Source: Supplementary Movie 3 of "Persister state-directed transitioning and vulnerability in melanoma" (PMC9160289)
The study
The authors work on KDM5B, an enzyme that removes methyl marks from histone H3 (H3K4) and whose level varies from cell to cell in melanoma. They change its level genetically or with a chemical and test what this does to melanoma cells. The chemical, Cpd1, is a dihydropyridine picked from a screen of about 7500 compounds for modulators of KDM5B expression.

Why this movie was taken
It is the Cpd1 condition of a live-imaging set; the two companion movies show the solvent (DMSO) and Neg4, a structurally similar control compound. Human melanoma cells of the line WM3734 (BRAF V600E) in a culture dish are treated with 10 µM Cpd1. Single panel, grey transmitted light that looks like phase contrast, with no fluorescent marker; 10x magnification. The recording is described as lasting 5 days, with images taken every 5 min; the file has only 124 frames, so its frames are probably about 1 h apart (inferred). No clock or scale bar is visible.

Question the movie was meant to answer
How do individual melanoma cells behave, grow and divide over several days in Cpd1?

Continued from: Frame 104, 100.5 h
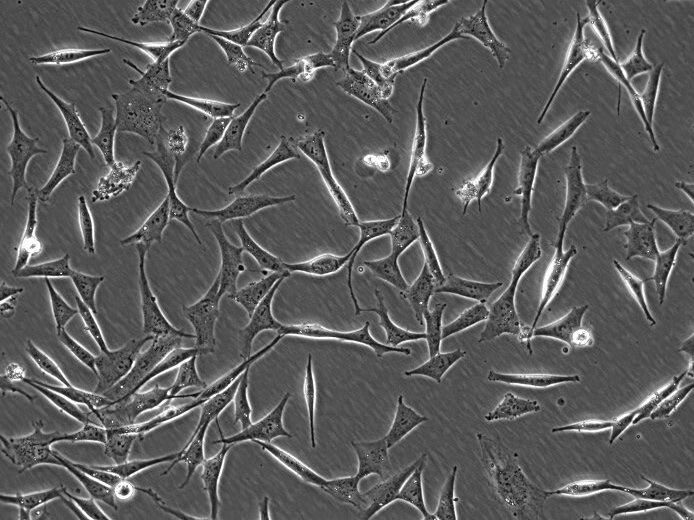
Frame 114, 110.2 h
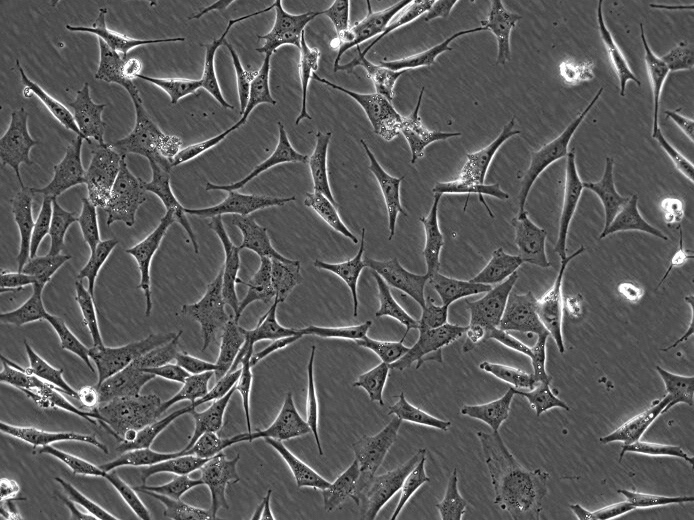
The melanoma cells keep dividing at 110 h in Cpd1, while several others collapse. A central-chain spindle, still spread at 100.5 h, is round by 101.5 h and is replaced by flat cells at 103.4 h. Beside the right-hand chain, a triangular cell and the round one touching it become a lobed cluster and a bright doublet by 103.4 h. Three cells have respread there by 105.4 h, so perhaps more than one cell divided, or one split three ways.

The small, dark-beaded lower-right cell, which looked sick, recovers: it stays beaded through 104.4 h, then is smooth and elongated at 105.4 h. A separate round cell, already beside it at 104.4 h, remains single and round through 106.3 h and spreads as one cell by 108.3 h, so it probably reattached rather than divided.

Near the right edge, newly collapsed bodies, one on retraction fibres, could be dying. The granular cluster leaves its upper-right carrier, supporting attached debris there. The left-side cell I thought failing does not balloon; its granules now lie over broad, flat cells, so recovery or debris uptake is possible.

The broad lower-right cell remains undivided after at least 58 h, strengthening slow cycling or arrest.

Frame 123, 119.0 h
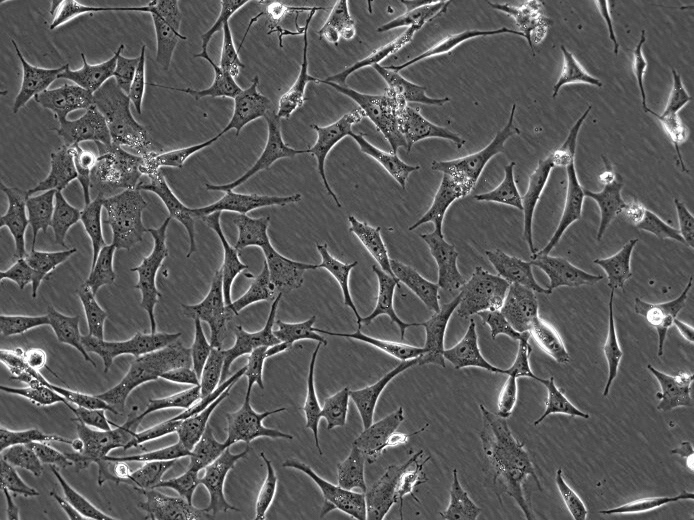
The melanoma cells still divide near the end of five days in Cpd1, and one body I listed as possibly dying was in mitosis. The isolated bright cell near the right edge cleaves by 111.2 h, flattens by 113.2 h and lies as a star and a spindle by 115.1 h.

The beaded lower-right cell again sprouts dark blobs at 111.2 to 112.2 h, is smooth at 113.2 h, sprouts them more strongly at 114.1 to 116.1 h and largely loses them by 117.1 h. Such repeated recovery means reversible blebbing or vacuolation rather than dying; the cell then narrows into a refractile spindle hanging below the centre-right group. In contrast, two bright, fibre-trailing bodies on the flat bottom cells may be dying. A round body near the right edge stays uncleaved for about four hours, fitting death or delay.

The population is now roughly 120 to 140, about two net doublings. As mitosis itself is brief, any slowing probably lies in interphase, with death adding losses. The broad lower-right cell elongates but remains undivided after at least 67 h, my strongest slow-cycling or arrest candidate; linking it to KDM5B needs controls and a marker.

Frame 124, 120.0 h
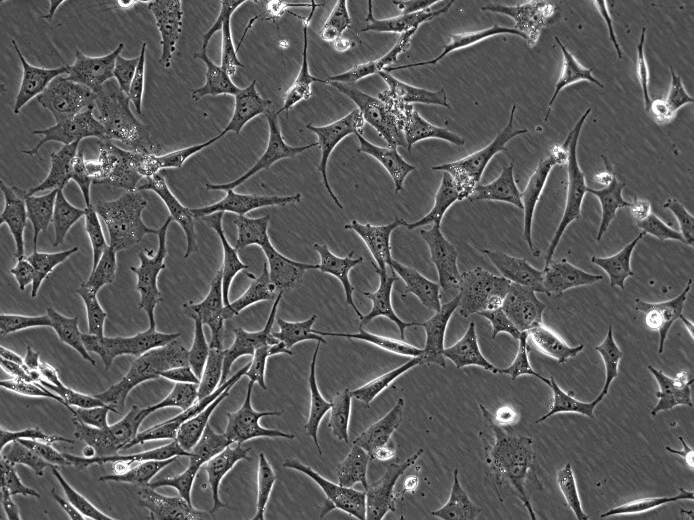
The melanoma cells are still entering and completing mitosis at five days in Cpd1. The narrow, refractile spindle hanging below the centre-right group lets go of its neighbours and becomes a smooth, round cell within an hour, probably entering mitosis. It is the cell that repeatedly grew and lost dark blobs, so that blebbing was probably not a step towards death, although rounding by detachment cannot be excluded yet. A cell at the upper-right edge also rounds. In the left-hand group, the round cell is replaced by two closely apposed bright bands, most likely daughters meeting at a fresh cleavage plane.

The two fibre-trailing bodies on the flat bottom cells lose most of their fibres and shrink to granular remnants, strengthening the case for death. The round body near the right edge remains uncleaved after about five hours, increasingly unlike the quick mitoses seen elsewhere.

The broad lower-right cell retracts its upper part and widens, so it is motile yet undivided after at least 68 h. Slow cycling or arrest therefore coexists with active division here, but this field alone cannot show whether Cpd1 made such cells commoner.

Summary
WM3734 cells grip the dish, crawl, round up to divide and rebuild their adhesions as daughters. BRAF V600E normally keeps this cycle driven; KDM5B can alter it but is invisible here. In other work on this line, Cpd1 indirectly raises KDM5B (PMC13064131). In this movie divisions appear within the first hours, are commonest from 2.9 to 6.8 h, pause only briefly near 15.6 h and recur from 18.5 h to the end. Mitosis usually stays quick: at 75.1 to 77.1 h a cell rounds, cleaves and respreads within two hours. A minority stay round for four to six hours or more, and some of these still respread. Cells rise from about thirty to roughly seventy-five by 48.8 h and 120 to 140 by 120 h, about two net doublings, with field-edge crossings uncounted. Thin spindles are common near 52.7 h; broad, flat, multipolar cells are more prominent by 120 h, joined into networks. From about 56.6 h some cells collapse, balloon and disappear beside dividing neighbours. One broad lower-right cell stays undivided from at least 51.7 to 120 h, while remaining modestly motile.

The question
Individual cells behave unequally: many crawl and divide throughout (43.9 to 48.8, 62.4 to 67.3, 75.1 to 77.1, 111.2 to 115.1 h), some die (57.6 to 61.5, 88.8 to 95.6 h), and one stays undivided for at least 68 h. Cpd1 therefore imposes no lasting, population-wide arrest or general mitotic block. Growth is nevertheless slower than in the companion movies. Near 50 h, cells have increased about 2.4-fold here, against roughly 2.8-fold in Neg4 and fourfold in DMSO. Cells and their processes spread from about 14 to 70 per cent of the field by 120 h, against 11 to 90 per cent in DMSO and 15 to 92 per cent in Neg4, where slender cells pack into overlapping bundles. Long interphases plus death are the likely cause. With one field each, approximate counts, different starting densities and untracked lineages, this comparison is suggestive. A role for KDM5B cannot be judged without a readout.

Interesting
First, the broad, granular lower-right cell persists while neighbours divide. It could be slow-cycling, senescent or polyploid after failed cleavage. I am confident that no division is visible, but unsure of its state, and such cells are not unique to Cpd1: a broad, flat cell in Neg4 persists for about 27 h, then rounds up. FUCCI, DNA content, a KDM5B reporter and senescence staining would distinguish these states; Cpd1 washout would test reversibility.

Second, rounding has several outcomes. The central pair forms two bodies by 88.8 h, then swells by 95.6 h and dies. A large cell splits into three or four lobes at 59.5 h, and a similar cluster later yields several flat cells by 65.4 h, perhaps a multipolar division. Confidence is moderate for the death and low for the multipolar division; histone-labelled chromosomes with caspase and membrane-integrity dyes, compared across all three conditions, would test both.

Third, apparent sickness can be reversible. A small lower-right cell grows and loses dark surface blobs several times from 92.7 to 117.1 h, then rounds up at 120 h, probably for mitosis. Other living cells carry bright granules from about 95 h, which may be engulfed neighbours, attached debris or internal vesicles; one cluster simply detaches near 109 h. Confidence in engulfment is low. Labelling dead cells with a pH-sensitive dye and imaging lysosomes and membrane would separate uptake, debris and blebbing.

